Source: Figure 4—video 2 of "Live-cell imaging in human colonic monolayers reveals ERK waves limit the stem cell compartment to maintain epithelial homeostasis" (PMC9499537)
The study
The authors grow human colon organoids as flat monolayers and follow ERK signalling in single living cells. The line used, GiLA1, comes from a patient's polyp. Its monolayers form regularly spaced clusters of densely packed cells, called nodes, surrounded by less dense non-node cells.

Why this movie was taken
To map ERK activity over time in one node and its surroundings; no drug treatment is mentioned. Cells express H2B-iRFP670 (nuclei) and ERK-KTR-mRuby2, a reporter that is mostly nuclear when ERK activity is low and mostly cytoplasmic when it is high. Left: greyscale fluorescence, apparently the ERK-KTR (not labelled), with coloured outlines, apparently the boundaries drawn by software around clusters of ERK-active cells in that frame; the outline colours are not explained. Right: the ERK-active regions summed over time points into a heat map (yellow high, blue low), apparently building up as the movie runs. One image every 7 min for 16 h. No clock or scale bar in the frames.

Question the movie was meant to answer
How is ERK activity distributed over time across the node and the surrounding cells?

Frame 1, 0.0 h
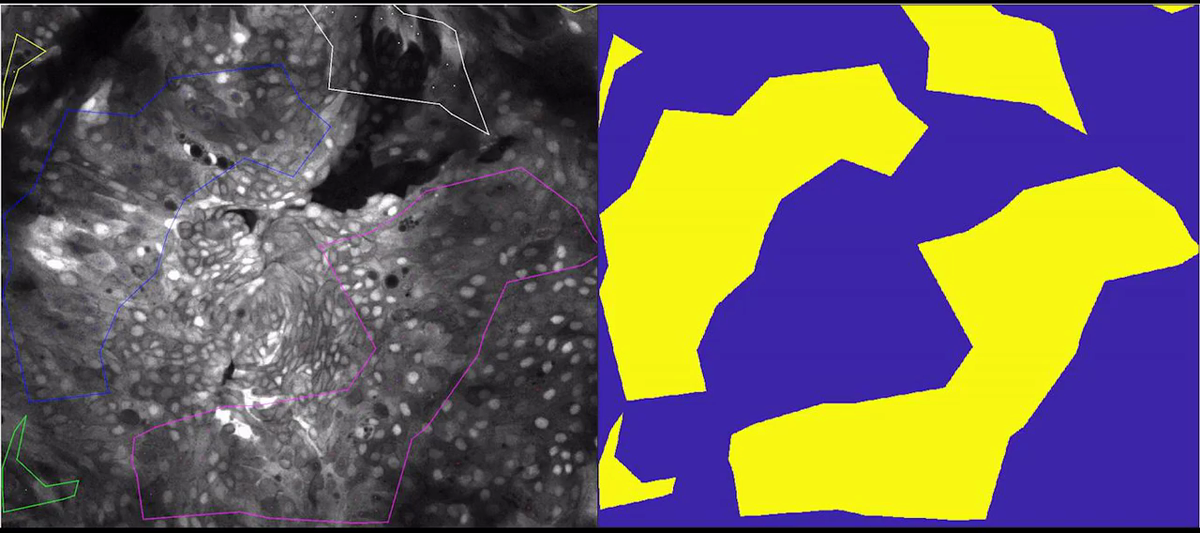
This is a flat human colon epithelium in which densely packed node cells sit among more spread non-node cells. ERK is the last kinase in the EGFR–RAS–RAF–MEK cascade, which helps drive proliferation, survival and migration. When ERK is active it phosphorylates the KTR, which favours the reporter's export from the nucleus; when activity falls, phosphatases let it return. Nucleus-to-cytoplasm balance therefore reports activity in each cell within minutes, whereas overall brightness mostly reflects expression level. In other epithelia, ERK-active cells can shed EGFR ligands that activate their neighbours, so activity spreads as waves. Filming every 7 min should show whether activity here moves, and where it recurs.

At the start, ERK activity is already patchy and multicellular. Two large active domains flank the crowded, whorled node, one along its upper-left side and one curving from its right side to beneath it, with smaller patches at the field edges. Most of the node core lies outside them, as do cells farther to the lower right, many of which hold the reporter in bright nuclei, meaning low ERK. The partial ring could be a wavefront travelling outward or inward, or a stable zone of signalling around the node; one time point cannot tell. The summed map holds only this snapshot, so it says nothing yet about frequency.

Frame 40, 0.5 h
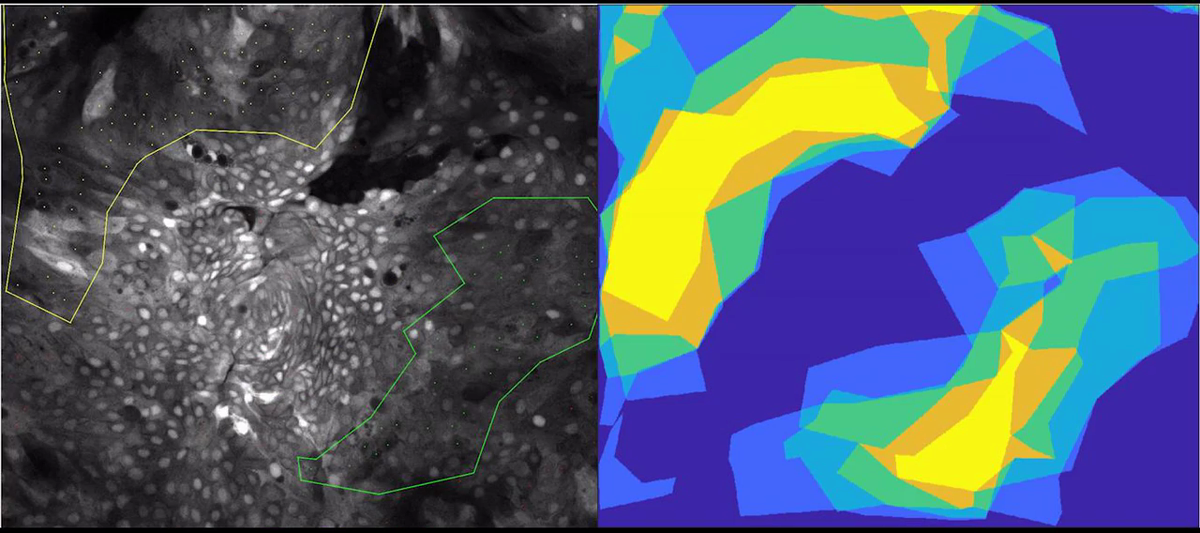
ERK activity is moving outward from the node on both sides, which favours a travelling wave over a fixed ring of signalling. On the right, cells beside the node drop out of the active domain while cells farther out join it. Many of those outer cells held the reporter in bright nuclei at the start; their nuclei are now dimmer, as expected if ERK has switched on and the KTR has been exported. Around the node's right rim, bright nuclei now stand out, so ERK there has probably fallen. The upper-left domain also retreats from the node and spreads into the outer epithelium.

The cells themselves barely move, so a signalling state is passing through them, probably by ligand shedding to neighbours and then recovery. The advance is uneven: the right domain shrinks and splits, briefly reaches back beneath the node, then lies farther out, so individual outlines are noisy.

Activity has overlapped most in two flanking arcs and is absent from most of the node core, but half an hour is too short to judge frequency.

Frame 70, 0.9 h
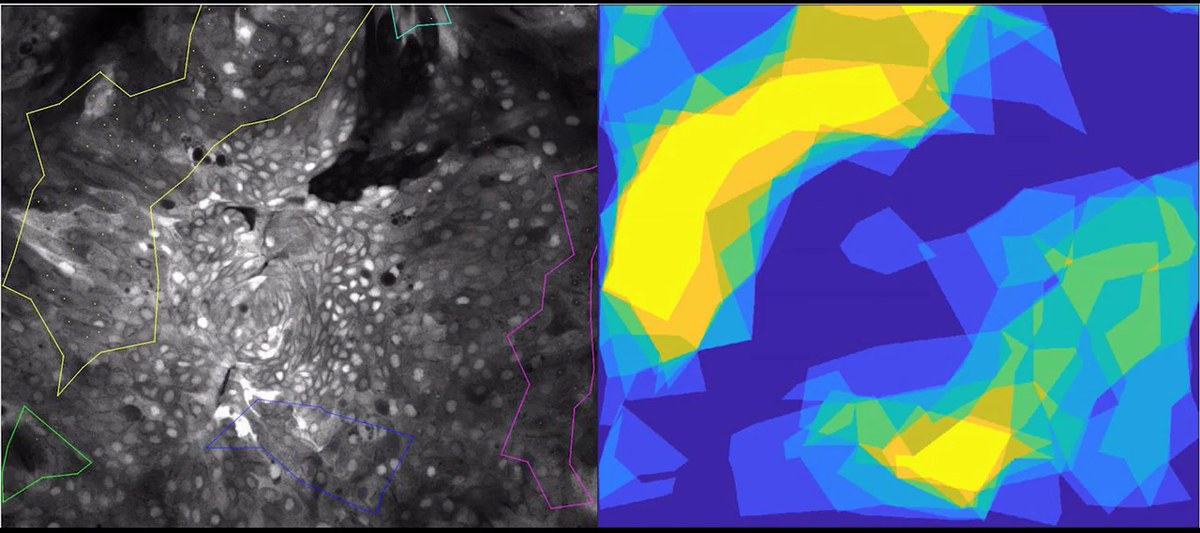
On the right, the ERK wave keeps travelling away from the node and is now leaving the field. The active domain there has narrowed to a strip at the far edge, having moved several cell rows, and the cells it left behind show the reporter in visible nuclei again, so their ERK has probably switched off. This short active phase, with low activity behind the front, fits neighbour-to-neighbour activation followed by recovery, though ligand shedding is not shown here.

The upper-left side behaves differently. Its domain reaches back to the node's left rim while cells at the outer corner drop out. That corrects my earlier reading of steady outward retreat: these cells may have more sustained ERK activity, or a second pulse may be starting near the node. Activity also lingers or recurs beneath the node.

Inside the crowded core, one small patch near its upper margin is outlined at about 0.7 h and gone in the next image, so it is either a brief local pulse that failed to spread or clustering noise.

The summed map now separates a persistent upper-left arc and a spot below the node from the briefly active right side, whose fading reflects rescaling, not lost counts. The node core remains mostly inactive.

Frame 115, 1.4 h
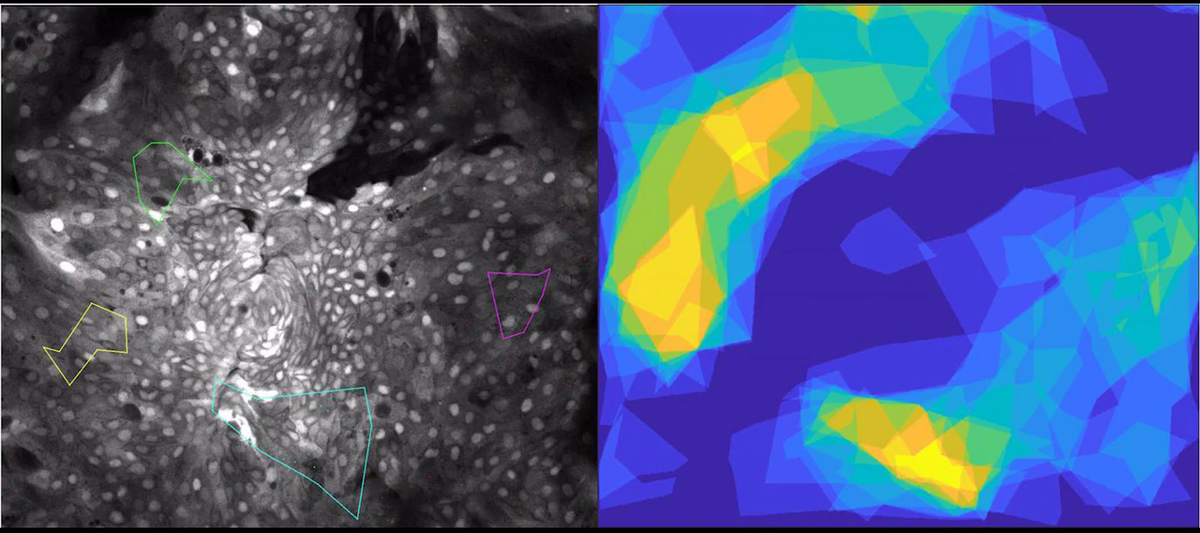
The epithelium around the node is returning to a low-ERK state almost everywhere, except just beneath the node. The upper-left domain loses its upper part first, then its outer cells, and soon afterwards breaks into two small remnants on the node's left flank. Nuclei stand out again among the cells it covered, as expected if ERK has fallen and the KTR has been re-imported. This weakens my suggestion of a second pulse starting there: the patch spread nowhere, so a prolonged first activation now ending fits better. On the right, the wave has passed, leaving only small, shifting patches that may be clustering noise.

Cells beneath the node stay active throughout, so the highest counts in the summed map now include this spot, while the upper-left arc dims relative to it. Sustained activity here suggests a local stimulus, perhaps ligand from the very bright, irregular cells next to it, though expression level could also explain their brightness. The domain has not yet launched a new outward wave. The node core remains mostly inactive.

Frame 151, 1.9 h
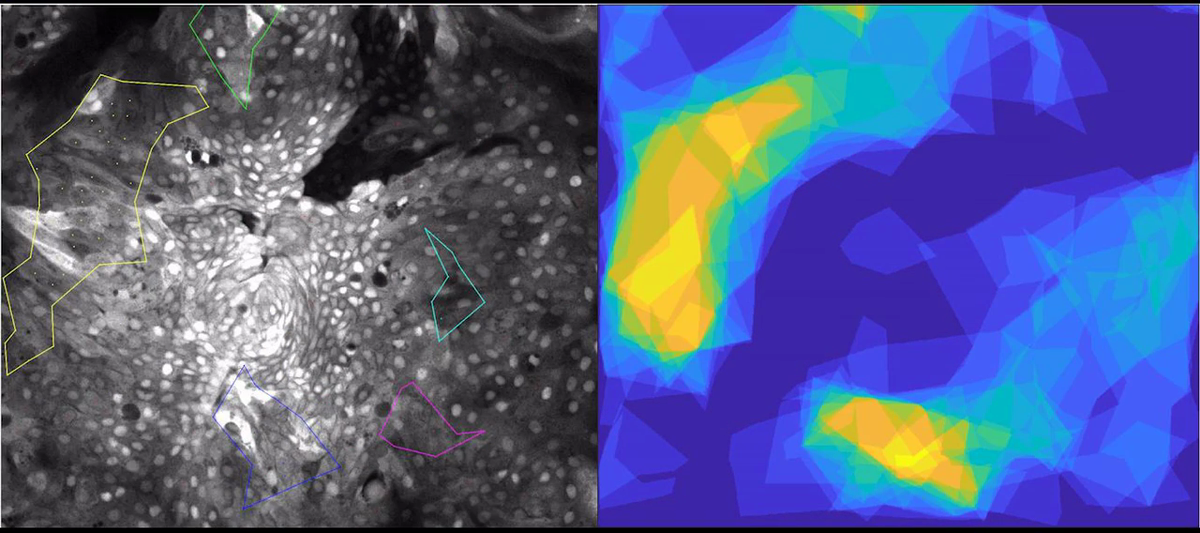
ERK switches on again across the node's left flank, starting a second pulse there only a few frames after the first subsided. The two remnants give way to one broad active domain spanning many cells. Very bright nuclei among the elongated cells there lose their contrast as the cytoplasm brightens, which is direct evidence of KTR export. This reverses my 1.4 h reading that activity there was simply ending. The domain then reaches the outer epithelium and shifts upward, while its lower cells drop out. It appears almost at once, so its origin is not resolved; partly active cells may have crossed the detection threshold together.

Beneath the node, activity persists, extends briefly to the right, then contracts, leaving a separate patch farther out. That could be a weak outward wave or noisy clustering.

Repeated activity at the same flank restores the upper-left arc to the highest counts, alongside the spot below the node. The core still shows no sustained activity.

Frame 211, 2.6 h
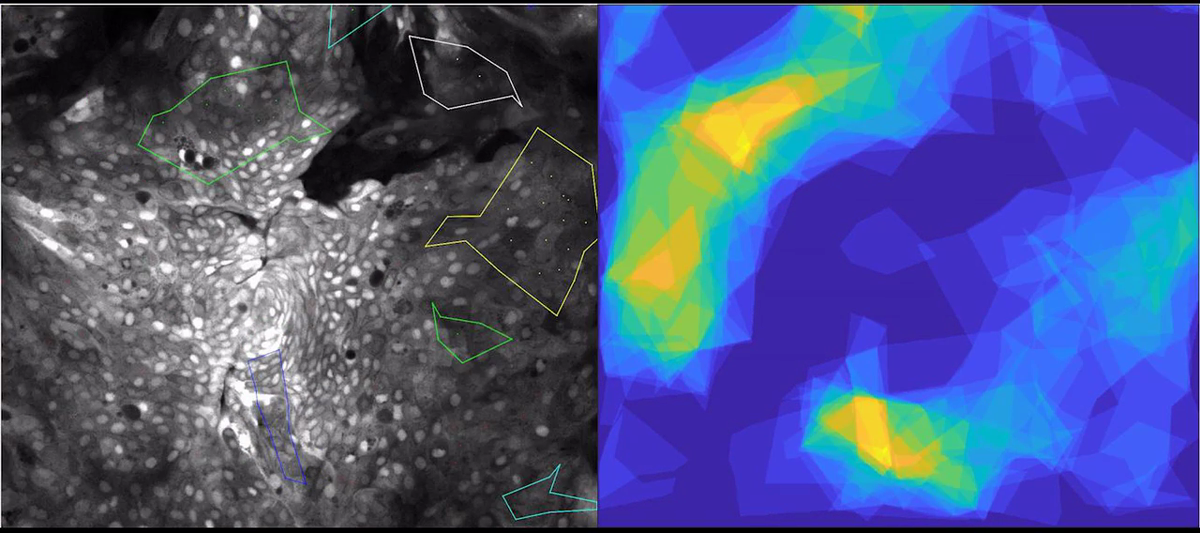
The second ERK pulse is travelling around the node rather than straight out from it. Activity leaves the left flank, where nuclei brighten again as the KTR returns, passes through the upper epithelium, and by the end occupies cells directly above the node, beside the dark gap. Little cell displacement accompanies this, so the signal is again being relayed or triggered in successive cells.

On the right, ERK activity reappears at the field edge and within a few frames spreads inward. Nuclei that were bright there lose contrast, so this is real KTR export, not clustering noise. The direction is opposite to the first wave's, so not every wave starts at the node; the source probably lies outside the field, although near-synchronous activation could mimic inward spread.

Beneath the node, the active domain shrinks to a narrow strip that briefly reaches the node's lower margin. Recurrent activity still accumulates mainly in the upper-left arc and this spot, increasingly on the right, and hardly in the core.

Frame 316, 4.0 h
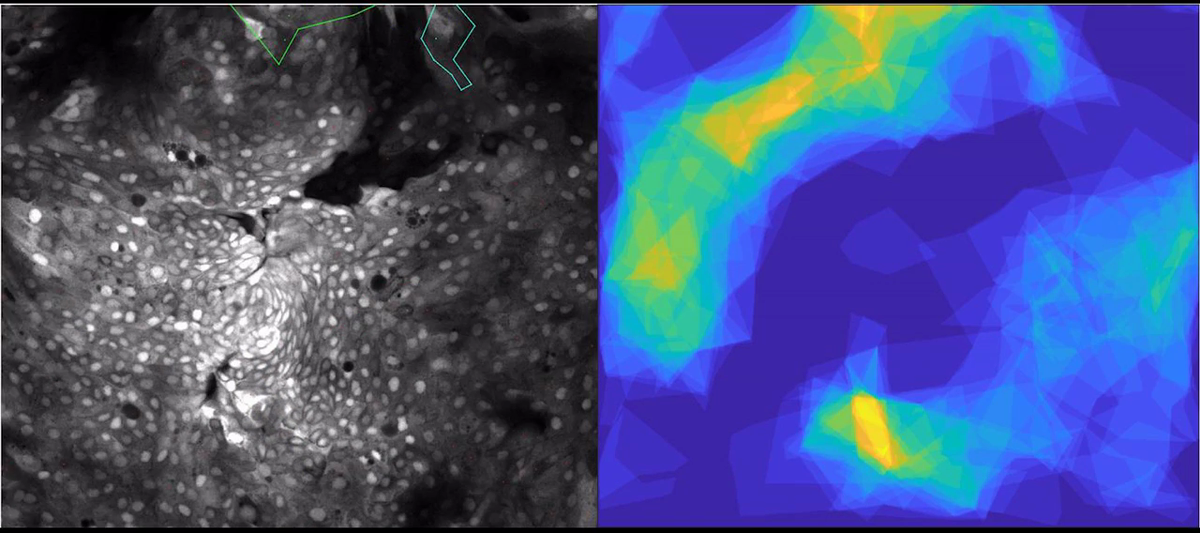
By the end of this interval ERK activity has collapsed to low levels almost everywhere. The second pulse carries on from above the node to the upper field edge, spreading across the top of the dark gap before breaking up. The cells it leaves just above the node show distinct nuclei again.

A third pulse fires briefly on the left flank. The elongated cells' bright nuclei lose contrast as the KTR is exported, then stand out again within about half an hour. Small active patches above and below them follow, perhaps a failed relay. These cells therefore pulse repeatedly, and quickly, rather than staying on.

On the right, the incoming domain shrinks to small inner patches, but a fresh pulse soon follows. It appears at the field edge from about 3.3 h, spreads inward into a broad domain by 3.6 h as nuclei there fade, then breaks into two patches and is gone by 4.0 h. A last small patch lies beside the node's right rim, so the wave nears the crowded cells but does not enter them.

Beneath the node, activity widens briefly around the very bright cells, then ends after about 3.6 h, so the local stimulus I proposed is long-lived but not constant. The summed map still peaks here and along the upper arc, now extended to the field edge.

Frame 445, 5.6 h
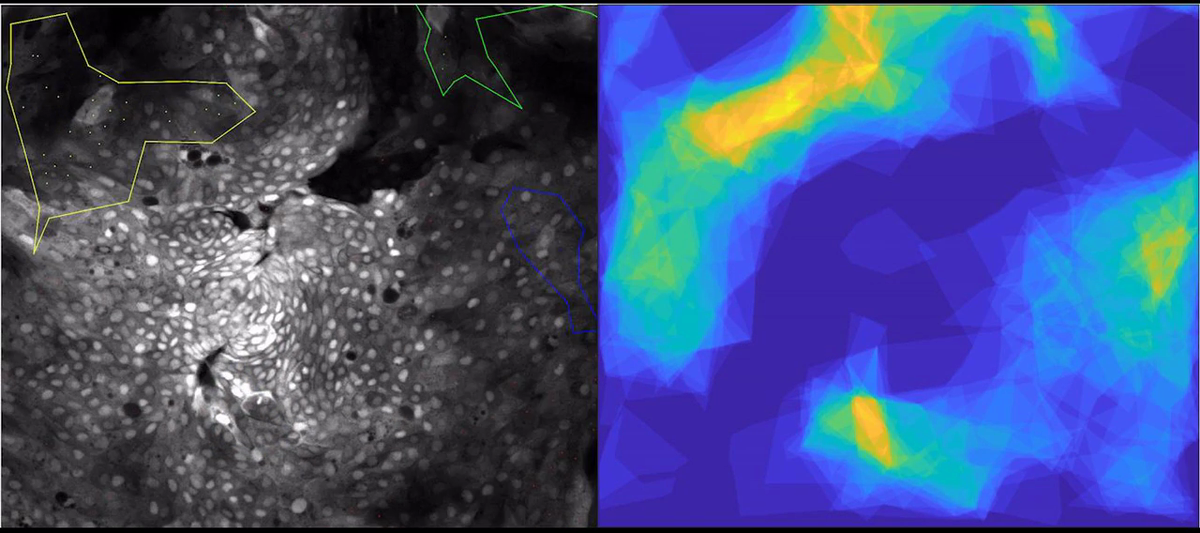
The quiet state at 4.0 h was only a pause: ERK now fires again in the non-node epithelium on both sides, while the node core stays mostly inactive. On the right, another pulse appears along the field edge, spreads inward within about 20 min, occupies cells nearer the node by 5.0 h, then largely ends there as a patch appears farther down. Like the earlier inward waves, it stops short of the crowded cells, perhaps because they respond weakly or are refractory.

The upper-left epithelium stays active from about 4.7 h, and its domain expands to the outer corner. Beside it, bright nuclei of elongated flank cells fade, return by 5.3 h and fade slightly again, indicating repeated KTR export.

Beneath the node, only two brief patches appear, at about 4.1 and 5.3 h, while the very bright cells dim and shrink. This is compatible with a fading local stimulus but does not prove it. Cumulative activity now peaks in the upper arc, with a new right-edge hotspot, so recurrent firing no longer favours the spot below the node.

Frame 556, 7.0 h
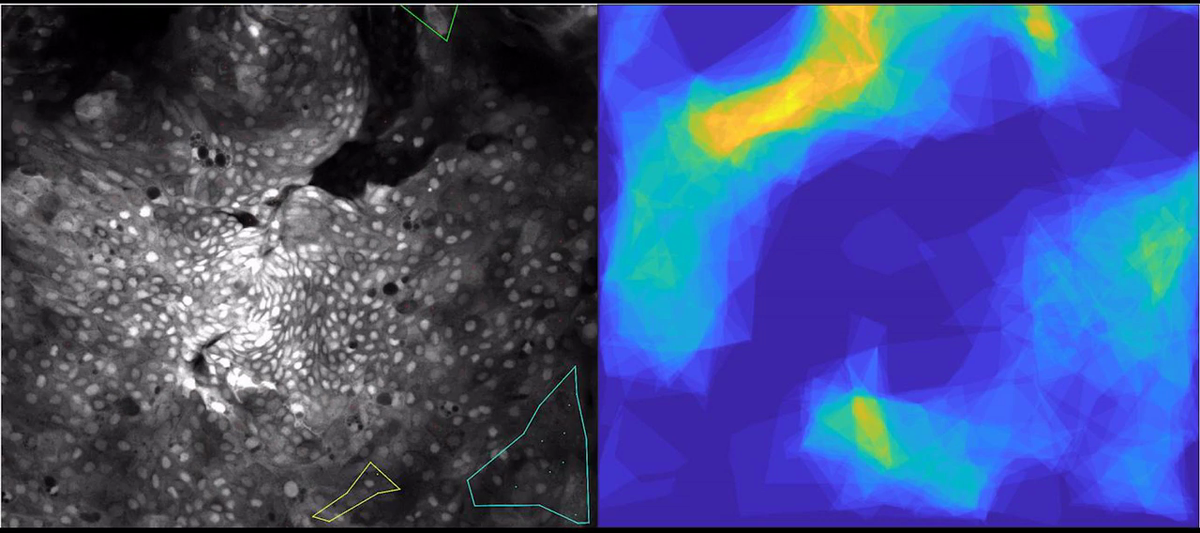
The upper-left ERK pulse now runs its course as a wave. It first spreads from the outer corner toward the node's flank, then shifts within about 30 min into the epithelium above the node, shrinks at the upper field edge and is gone by 7.0 h. Behind it, nuclei on the left flank stand out again, showing KTR re-import. This is much the route of the second pulse, so these cells can be re-excited along the same path, probably because ligand sources or EGFR sensitivity differ locally.

On the right, the incoming pulse dwindles to small, intermittent patches closer to the node and dies, again without entering the core. By 7.0 h ERK switches on in a separate domain at the lower-right corner.

Beneath the node, ERK activity returns once, at about 5.9 h, in a patch running down from the very bright cells, and is gone soon after. Those cells brighten again at about the same time, so their earlier dimming is no longer good evidence that the stimulus there has faded for good. Cumulative activity still peaks in the upper arc; the other hotspots fade relative to it, and the core remains nearly empty.

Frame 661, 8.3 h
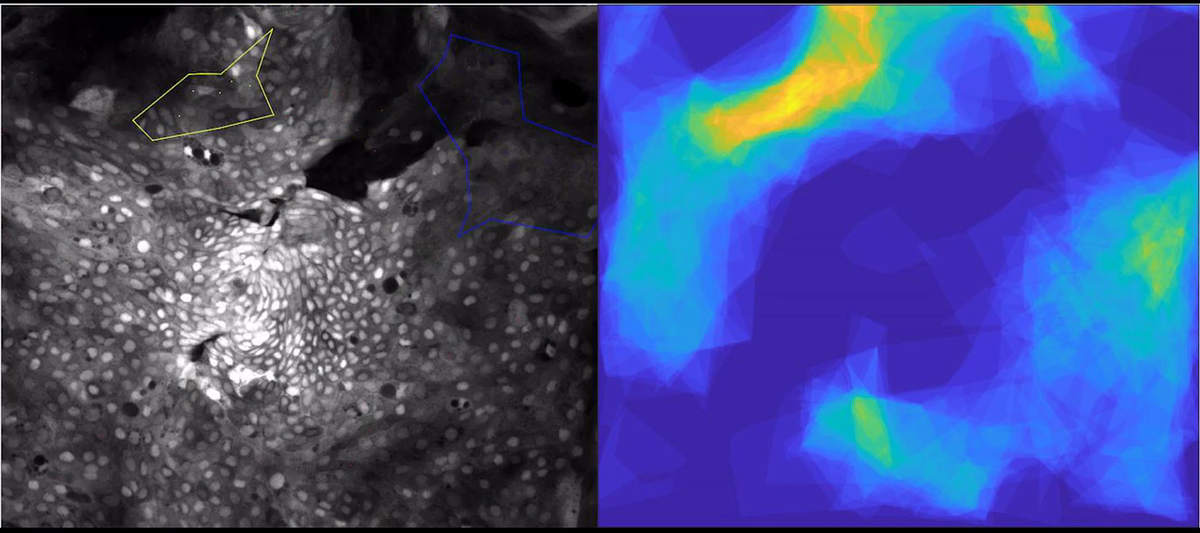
ERK activity now travels alongside the node on its right. From the lower-right corner, the new pulse spreads by 7.4 h into a broad domain covering much of the right-hand non-node epithelium, where nuclei lose contrast as expected from KTR export. Its lower cells then drop out while cells farther up join, and by 7.8 h it occupies only the upper part. Activity is undetected there at 8.1 h, then outlined again beside and beyond the dark gap at 8.3 h. Cells beside the gap already move their reporter into the cytoplasm from about 7.9 h, just after those below them, so this is probably the same wave arriving, with a missed detection in between. Once more the pulse skirts the crowded cells.

The epithelium above the node also fires, from a small patch at 7.3 h to a broad domain at 7.8–8.1 h, then contracts. The left flank keeps distinct nuclei and shows only one small, brief patch at about 7.9 h, so relay from there is not required, which weakens my idea of a fixed path.

Cumulative activity rises mainly on the right; the upper arc still leads, and the core remains nearly empty.

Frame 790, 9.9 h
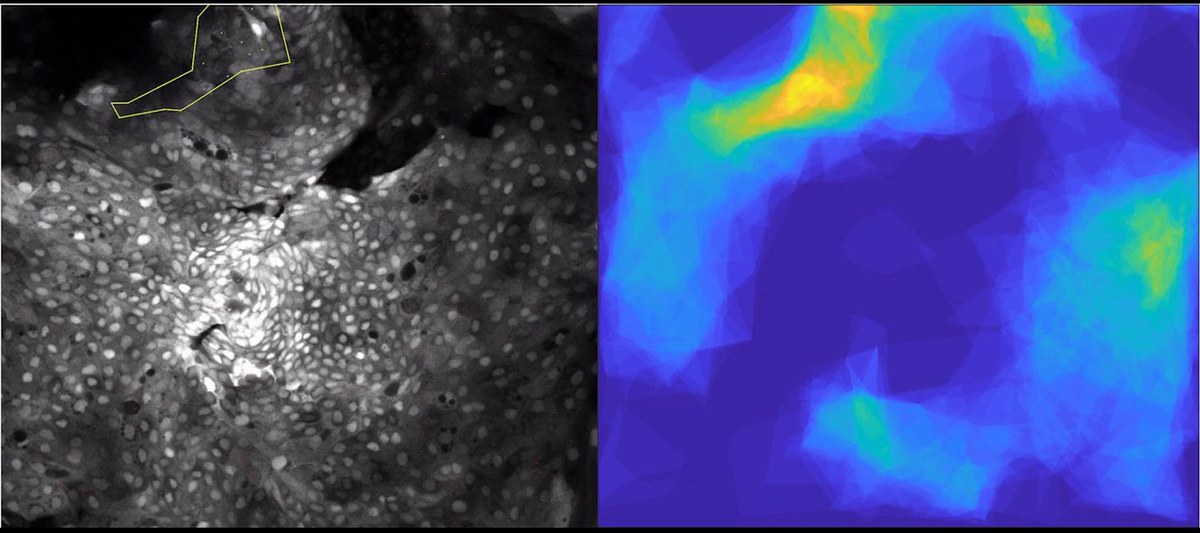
ERK fires again in the right-hand non-node epithelium, and this pulse runs the opposite way to the last one. Activity moves from beyond the dark gap at 8.3 h to just below it at 8.6 h, then down the right side, widening by 9.1 h into a broad domain that reaches the node's right rim. Many nuclei inside it lose contrast, as expected from KTR export, and stand out again by 9.4 h, when the domain has vanished. Cells beside the gap hold the reporter in the cytoplasm until about 8.7 h, as the cells below them fire again. The wave may therefore have turned back here rather than started anew, although a fresh trigger near the gap would look the same. Cells lower down the right side last fired around 7.4–7.6 h and had recovered, so they can be re-excited within about 1–1.5 h. The pulse again stops at the crowded cells, which probably respond weakly.

The epithelium above the node differs: a shifting domain persists there through 9.9 h, suggesting sustained or overlapping local stimulation. Cumulative activity concentrates there and on the right, while the left flank shows only one brief, small patch and the spot beneath the node and the core stay quiet.

